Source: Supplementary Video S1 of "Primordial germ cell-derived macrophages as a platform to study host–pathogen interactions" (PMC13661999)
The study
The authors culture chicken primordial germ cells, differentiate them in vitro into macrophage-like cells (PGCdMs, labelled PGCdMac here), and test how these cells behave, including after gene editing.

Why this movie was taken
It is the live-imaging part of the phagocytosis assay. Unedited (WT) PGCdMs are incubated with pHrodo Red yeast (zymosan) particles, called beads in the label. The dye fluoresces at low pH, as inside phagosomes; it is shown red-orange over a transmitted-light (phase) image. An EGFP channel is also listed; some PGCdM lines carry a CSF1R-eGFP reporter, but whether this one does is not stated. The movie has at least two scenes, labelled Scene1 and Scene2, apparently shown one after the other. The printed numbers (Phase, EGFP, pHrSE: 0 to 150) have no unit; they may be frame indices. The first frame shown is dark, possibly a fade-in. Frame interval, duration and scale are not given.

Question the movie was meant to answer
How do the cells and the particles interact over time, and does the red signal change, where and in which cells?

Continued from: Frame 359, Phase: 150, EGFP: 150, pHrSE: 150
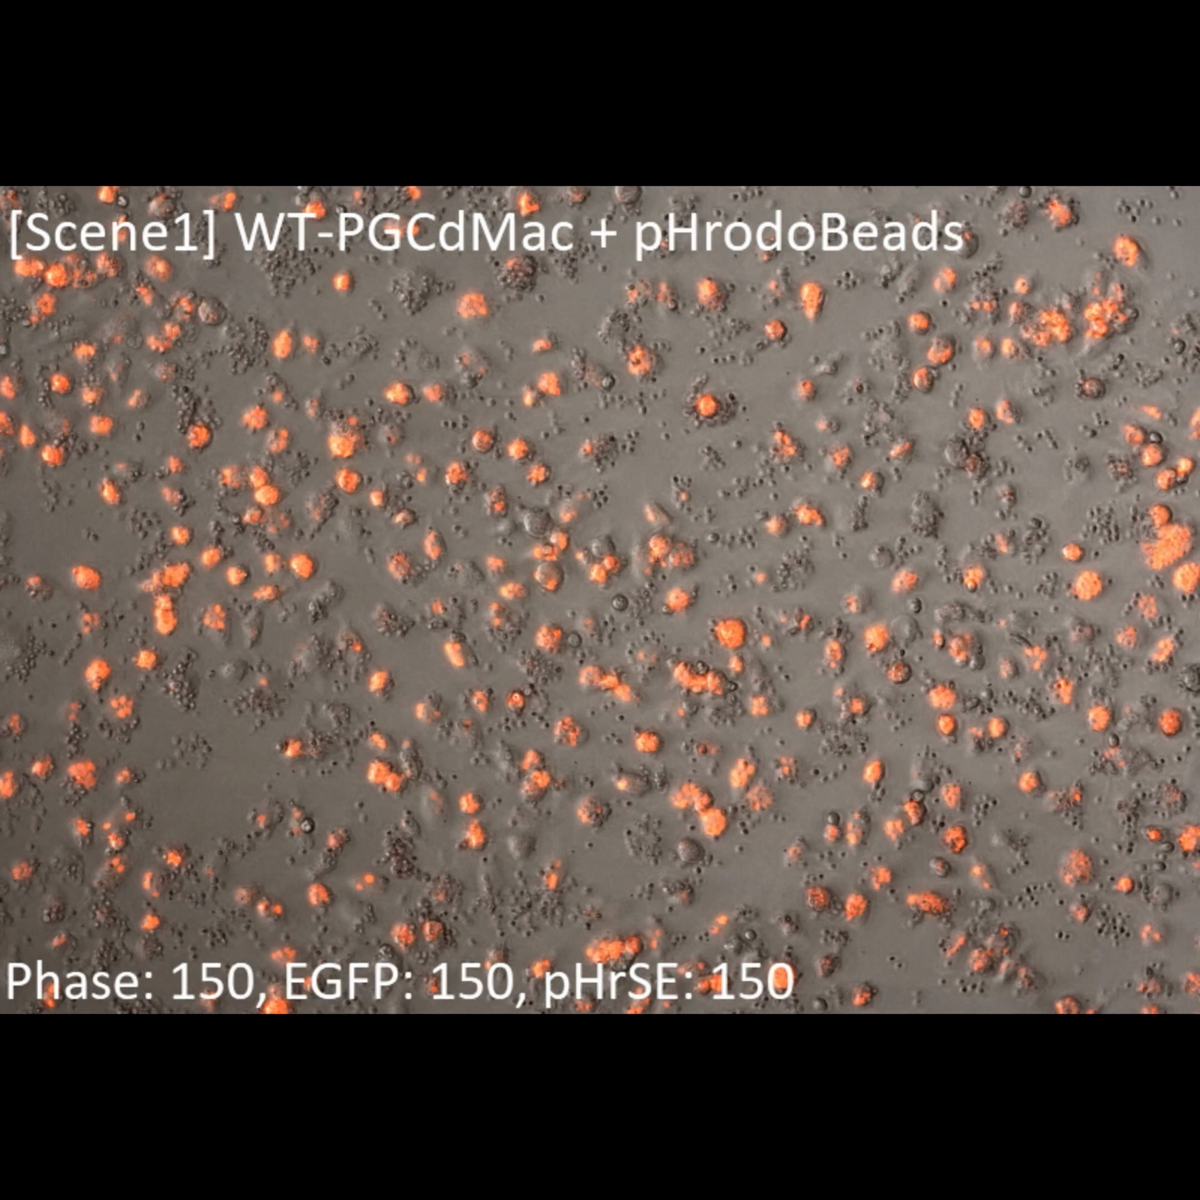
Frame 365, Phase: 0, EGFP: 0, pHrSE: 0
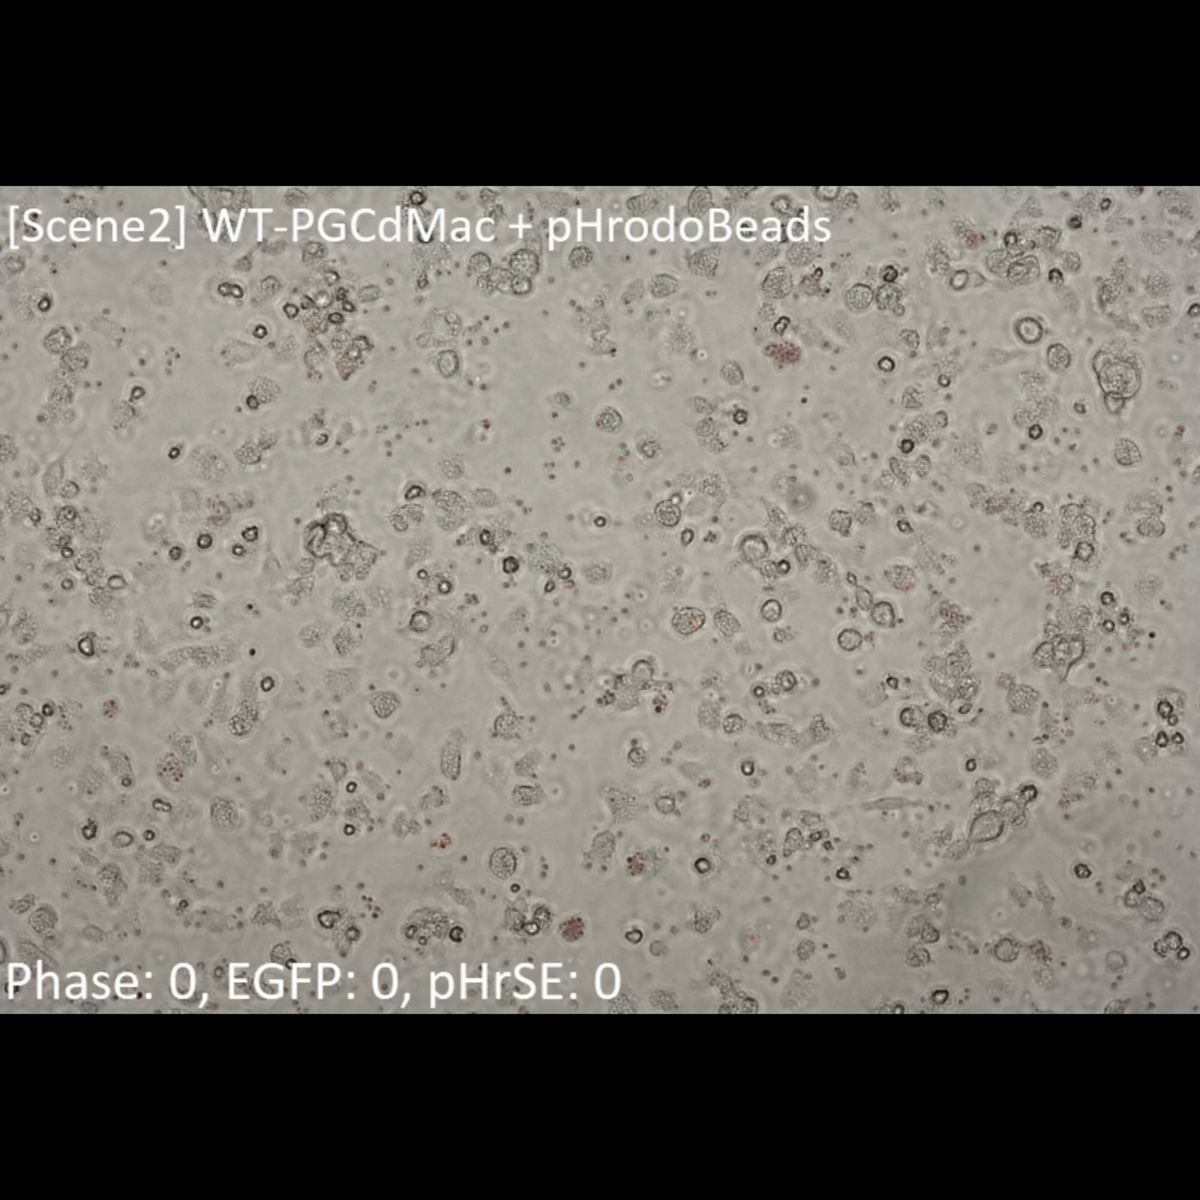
The movie restarts with a second field of WT PGCdMs, so the missing pHrodo signal reflects different cells at count 0, not phagosomes losing acidity. This is probably another position or replicate.

These cells are at the start of the encounter: most zymosan lies dim, singly or in small groups, among cells with little acidic cargo. One rounded cell near the centre already holds a compact pHrodo spot within its outline, probably an early acidified phagosome. Several tight particle groups are only weakly lit; they may be bound to cells, recently engulfed or simply clumped. The bright field here also makes weak signal hard to judge.

The population is again mixed, with spread granular cells, rounded cells, small refractile bodies and clumps, some bearing processes. Many granular cells carry no obvious particles, so granularity alone is weak evidence of cargo. EGFP remains undetectable.

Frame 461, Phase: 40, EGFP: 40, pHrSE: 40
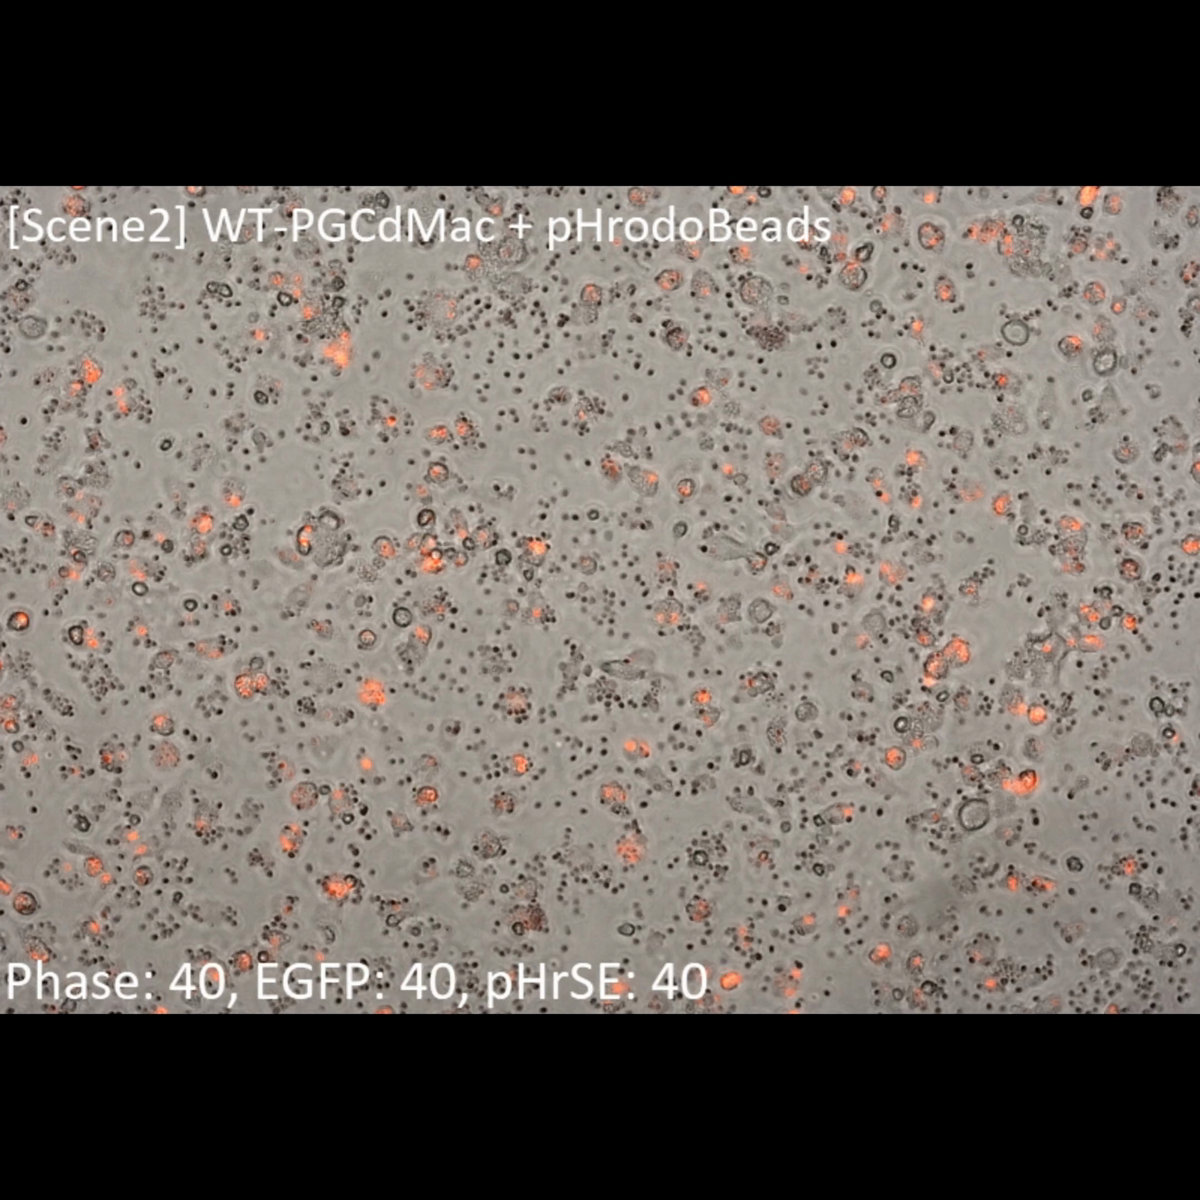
The PGCdMs in this second field repeat the shift from scattered early uptake to widespread phagosome acidification, so the response is not peculiar to one position. Free zymosan in view nearly doubles by about count 13 and keeps increasing to more than two and a half times its starting number by 40, probably by settling. Few pHrodo patches stand out at 10, about 20 by 15 and 42 by 20, and about 140 by 40. Prey arrival therefore probably sets part of the lag and the staggered onset, alongside differences in capture and maturation between cells.

A granular cell group right of centre shows the sequence well: particles gather on or in it while dim, then patchy signal fills much of it, as expected if engulfment precedes V-ATPase acidification. A neighbouring large, branched cell or cell group stays mostly unlit, with one small spot, despite the same surroundings.

The tight particle clumps in the upper middle and near the bottom remain dim, favouring unacidified aggregates over recently engulfed cargo. EGFP remains undetectable.

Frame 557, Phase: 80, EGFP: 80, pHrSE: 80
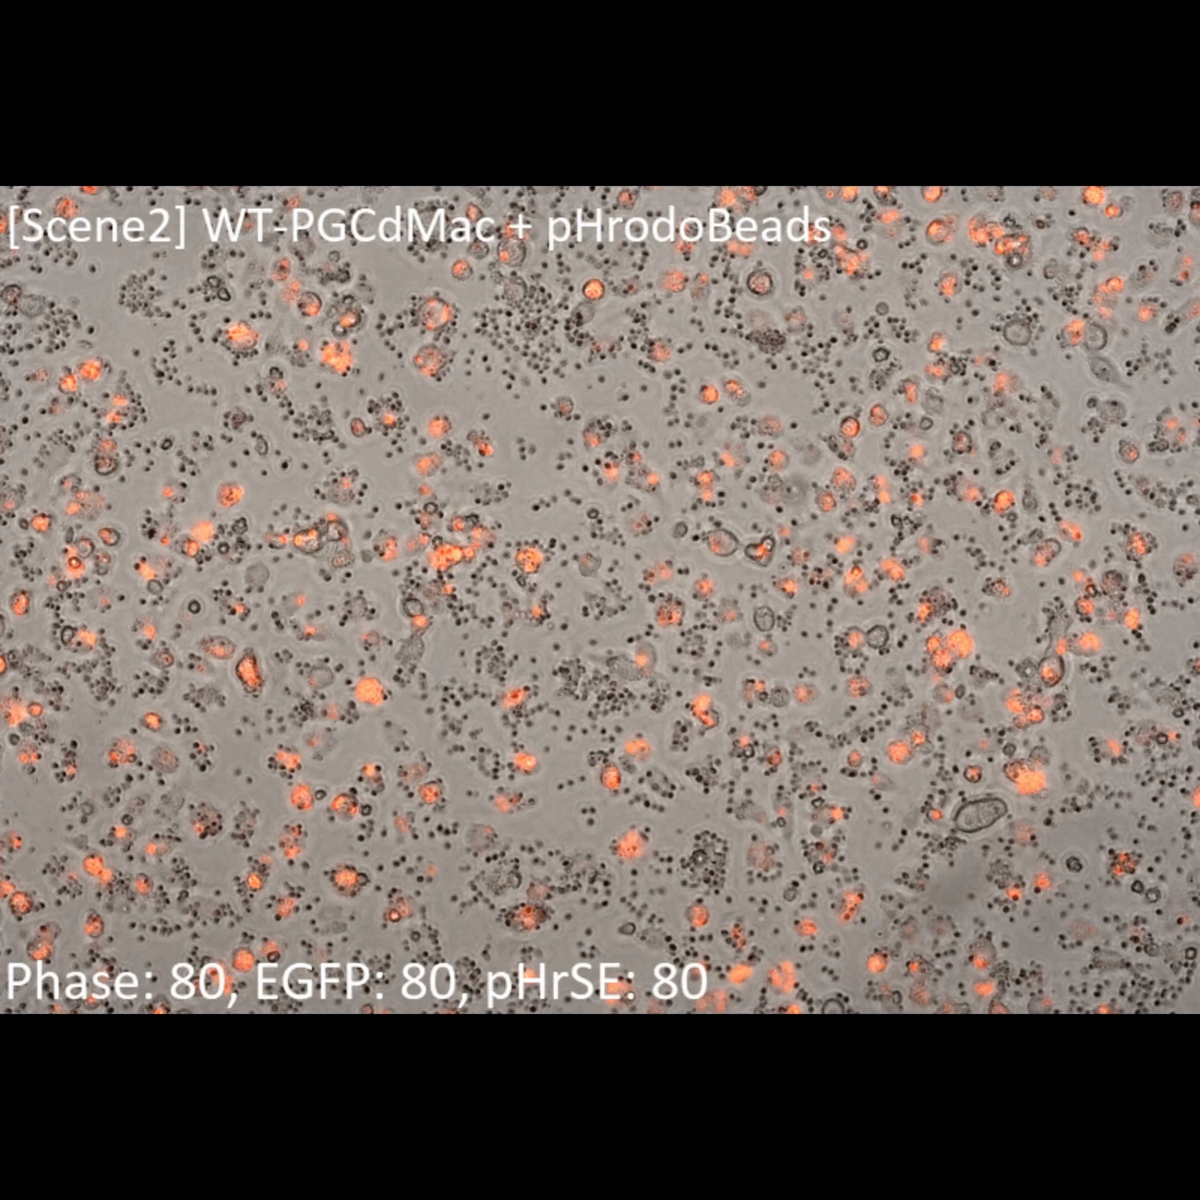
The PGCdMs here are filling with acidic cargo more than starting afresh: total pHrodo signal rises about two and a half times between 40 and 80, slowing only slightly after 60, while lit patches increase by less than half. A rounded cell in the upper middle goes from a weak patch to nearly uniform signal, and a cell left of centre with a few separate spots fills and elongates. Repeated uptake, continued V-ATPase acidification and phagosome fusion could each contribute.

Free zymosan keeps arriving until about 60–70, then levels off, and gathers into clusters with cleared ground between them. Moving cells probably sweep up and bind particles, though particles sticking to one another could help. Most clusters stay dim, so gathering seems to outpace acidification.

The large branched cell or group right of centre, almost unlit at 40, is a late responder: it resolves into a stalk and a rounded body whose cargo signal rises about fivefold. Below it, a larger, smooth-edged, unlit cell becomes oval, so it too is active without clear uptake. One compact loaded cell on the right loses most of its signal between 55 and 58, perhaps through phagosome leakage or death. EGFP remains undetectable.

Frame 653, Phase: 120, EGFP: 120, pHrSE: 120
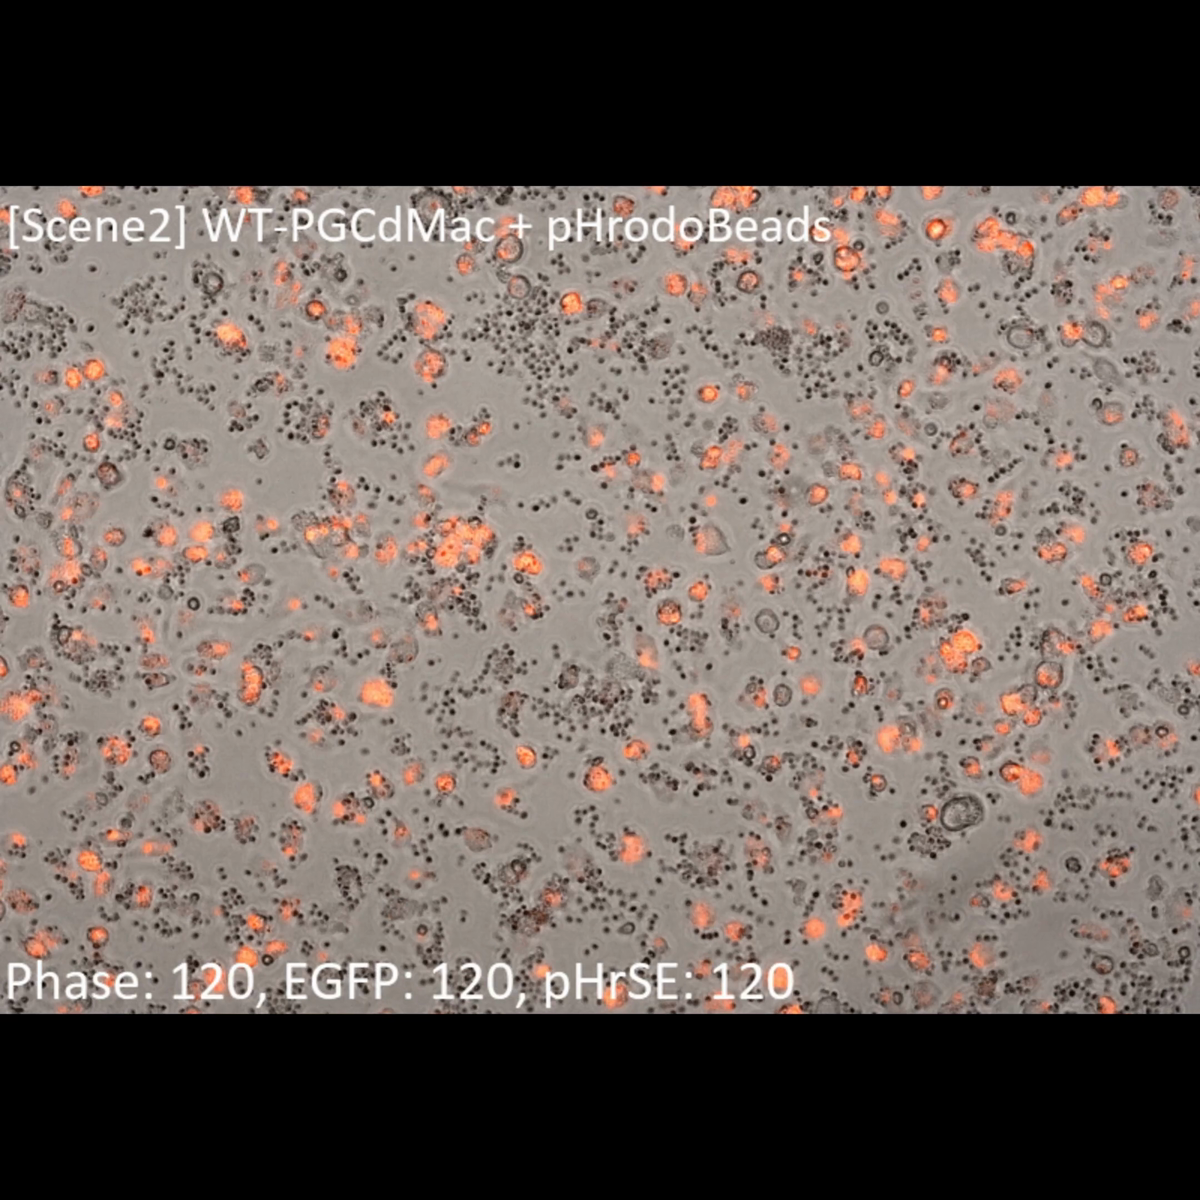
The PGCdMs in this second field are still gaining acidic cargo, but more slowly: total pHrodo signal rises about 30% between 80 and 120, a little over half the earlier gain. The filled, elongated cell left of centre and the bright cell to its right gain only 10–15%, as expected if V-ATPase pumping nearly offsets proton leak, though display saturation could mask more. Part of the slowing may also come from cells that fail.

Three loaded cells on the left and near the centre lose their signal abruptly. One near the bottom, ringed by particles, goes from bright to fully dark between 90 and 93, leaving a loose clump of dim particles; another at the left edge becomes a pale, flat ghost at 115, as in lysis; a third fades between 95 and 100. So some dim particle clumps here are former acidic cargo, not particles awaiting engulfment.

Loaded cells also gather. In the middle left, separate bright patches draw into a broader cluster, and a group right of centre becomes compact; adhesion and fusion cannot be told apart. The former branched group is now two stacked, rounded bodies, the lower holding bright cargo. The smooth-edged oval cell rounds up by about 110 without gaining clear signal. EGFP remains undetectable.

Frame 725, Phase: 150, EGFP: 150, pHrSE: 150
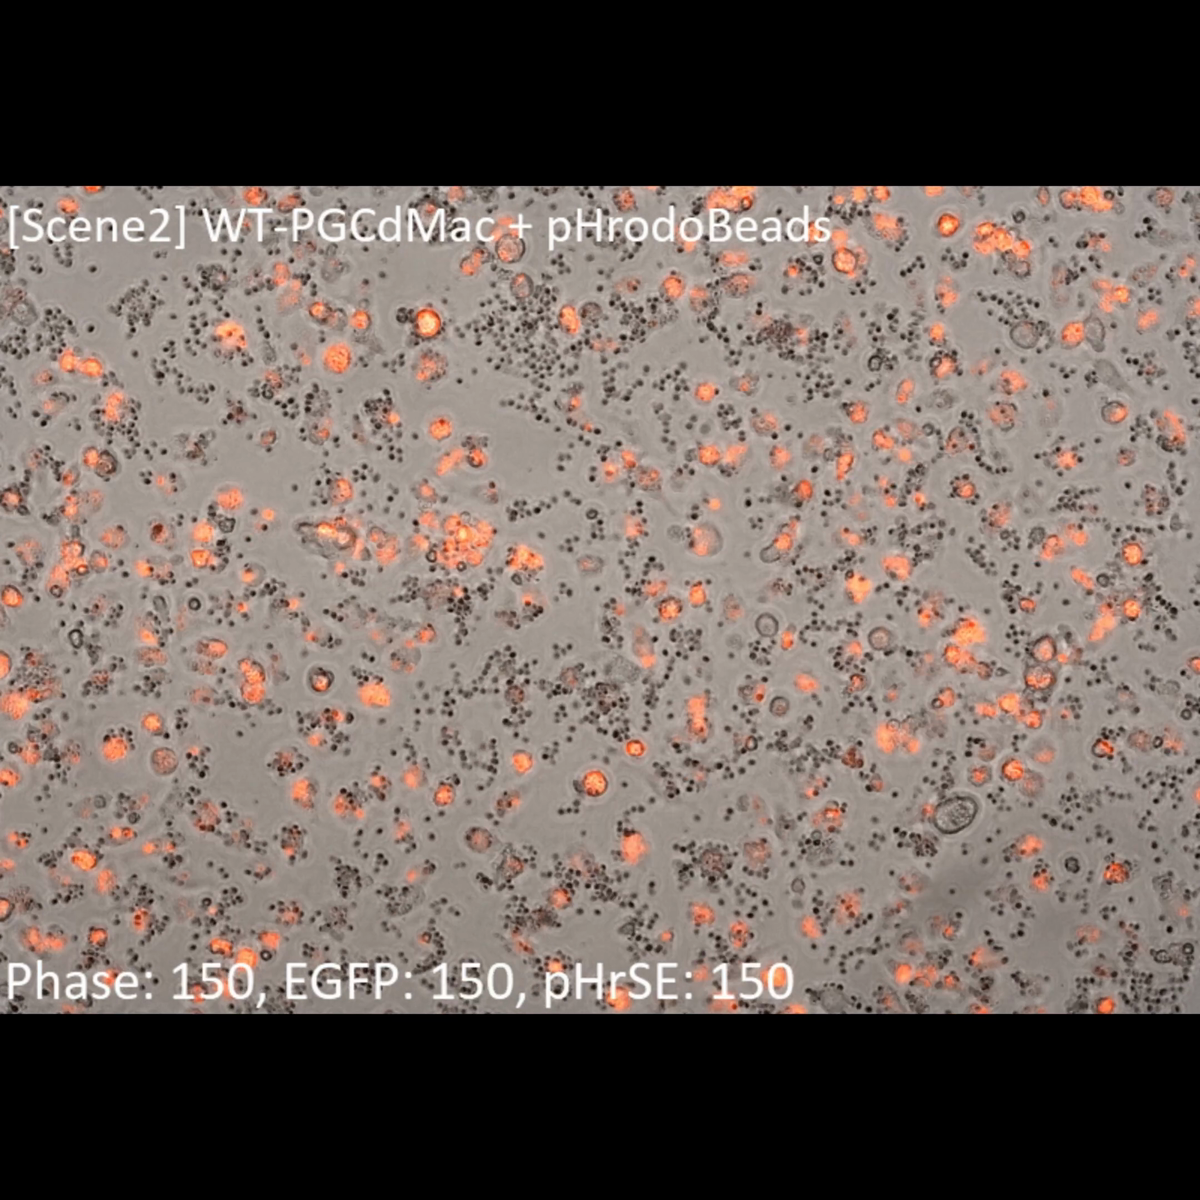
The PGCdMs come close to a plateau by the end of this field: total pHrodo signal gains about 9% after 120 and is nearly flat after 140. Most loaded cells retain acidic cargo while they reshape and regroup. In the upper part of the field, left of centre, a patchy loaded cell becomes compact, round and intensely bright by about 135. Its total signal hardly changes while its area shrinks, so it is stacking the phagosomes it has, perhaps as adhesion weakens, not acidifying new cargo.

Other cells lose acidity. At least four loaded cells across the field darken within one or two pictures between 138 and 145; one near the bottom right drops from half-bright to nothing at 140, leaving a flat, granular remnant among particles. Phagosome leakage or cell death would explain this, and such losses would help flatten the total.

The compact group right of centre loosens into separate bright patches, which argues against complete fusion there. The upper body of the former branched group acquires cargo signal by about 145, so late responders still exist.

The smooth-edged cell turns oval again by about 135, so its shape change is reversible; a small loaded cell beside it passes on no clear signal. Aggregates near the bottom remain mostly dim amid plentiful prey. EGFP remains undetectable.

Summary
Macrophage-like cells derived from germline precursors must bind zymosan, engulf it with actin-driven membrane, and acidify the phagosome by V-ATPase pumping, as known from other macrophages; pHrodo reports the last step. At count 0 in both fields, few PGCdMs carry signal. Patches of signal stand out from about 10–15, spread widely by 40–43, and fill many engaged cells by 80–83. The rise then slows without fully stopping: total signal grows about 30% from 80 to 120 and about 10% from 120 to 150. Prey settles onto the cells during the first 60–80 counts, so arrival shapes the rise as well as cell differences. Free particles stay dim and plentiful, which argues against acid medium, general dye brightening or depletion of prey.

Most loaded cells keep their acidic cargo while moving and regrouping, but not all. In about fifteen loaded cells, nearly all from count 80 on, most of the signal vanishes within one to three pictures and dim particles or a pale remnant stay behind. The late slowing therefore probably combines fuller cells, limited competence, display saturation and some loss of acidity.

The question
The movie answers it largely. pHrodo signal clearly rises within or on many PGCdMs while neighbouring free particles stay dim (Scene1 0, 43, 83; Scene2 0, 40, 80), as expected for phagocytosis with acidification. In this study's companion movie, WT cells given LPS and no particles show no such signal, so cell autofluorescence is unlikely if the display is the same. That movie also shows EGFP in the knockout line but none in WT, so its absence here fits unlabelled WT cells. Uneven response is normal: about 37–72% of chicken blood-derived macrophages became positive after 2 h with pHrodo zymosan (PMC7704517).

The movie cannot show engulfment of single particles or separate more cargo from lower pH, and it has no inhibitor control. The count advances 2.5 per new picture, so it is probably elapsed time, but its unit is not given.

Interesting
First, loaded cells can lose acidity suddenly. A Scene2 cell near the bottom goes dark at 90–93, another becomes a flat ghost at 115, and one of a touching Scene1 pair goes dark at 80–83. In mouse macrophages undergoing pyroptosis, acidic organelles lose their dye signal 6–9 minutes before the membrane ruptures (PMC6294780); whether these chicken cells die that way is unknown. Confidence in the loss is high, in death moderate. Test: add a membrane-impermeant DNA dye and a pH-independent particle label.

Second, dim particle clusters have mixed origins. Some never light up, some were acidic before, and in Scene1 the remnant of a darkened cell spreads around its bright neighbour by 150, perhaps to be cleared. Gathering may also outpace engulfment. Confidence is moderate. Tests: a cell-free control, antibody staining of outside particles, and cytochalasin D or bafilomycin.

Third, competence is uneven but not fixed. The Scene2 branched group, nearly unlit at 40, carries bright cargo by 80 and in both bodies by 150, whereas a large smooth-edged neighbour reshapes reversibly and stays unlit; it may be immature or another cell type. Confidence is low to moderate, from few cells. Test: track such cells, then stain for CSF1R and germ-cell markers such as DAZL.

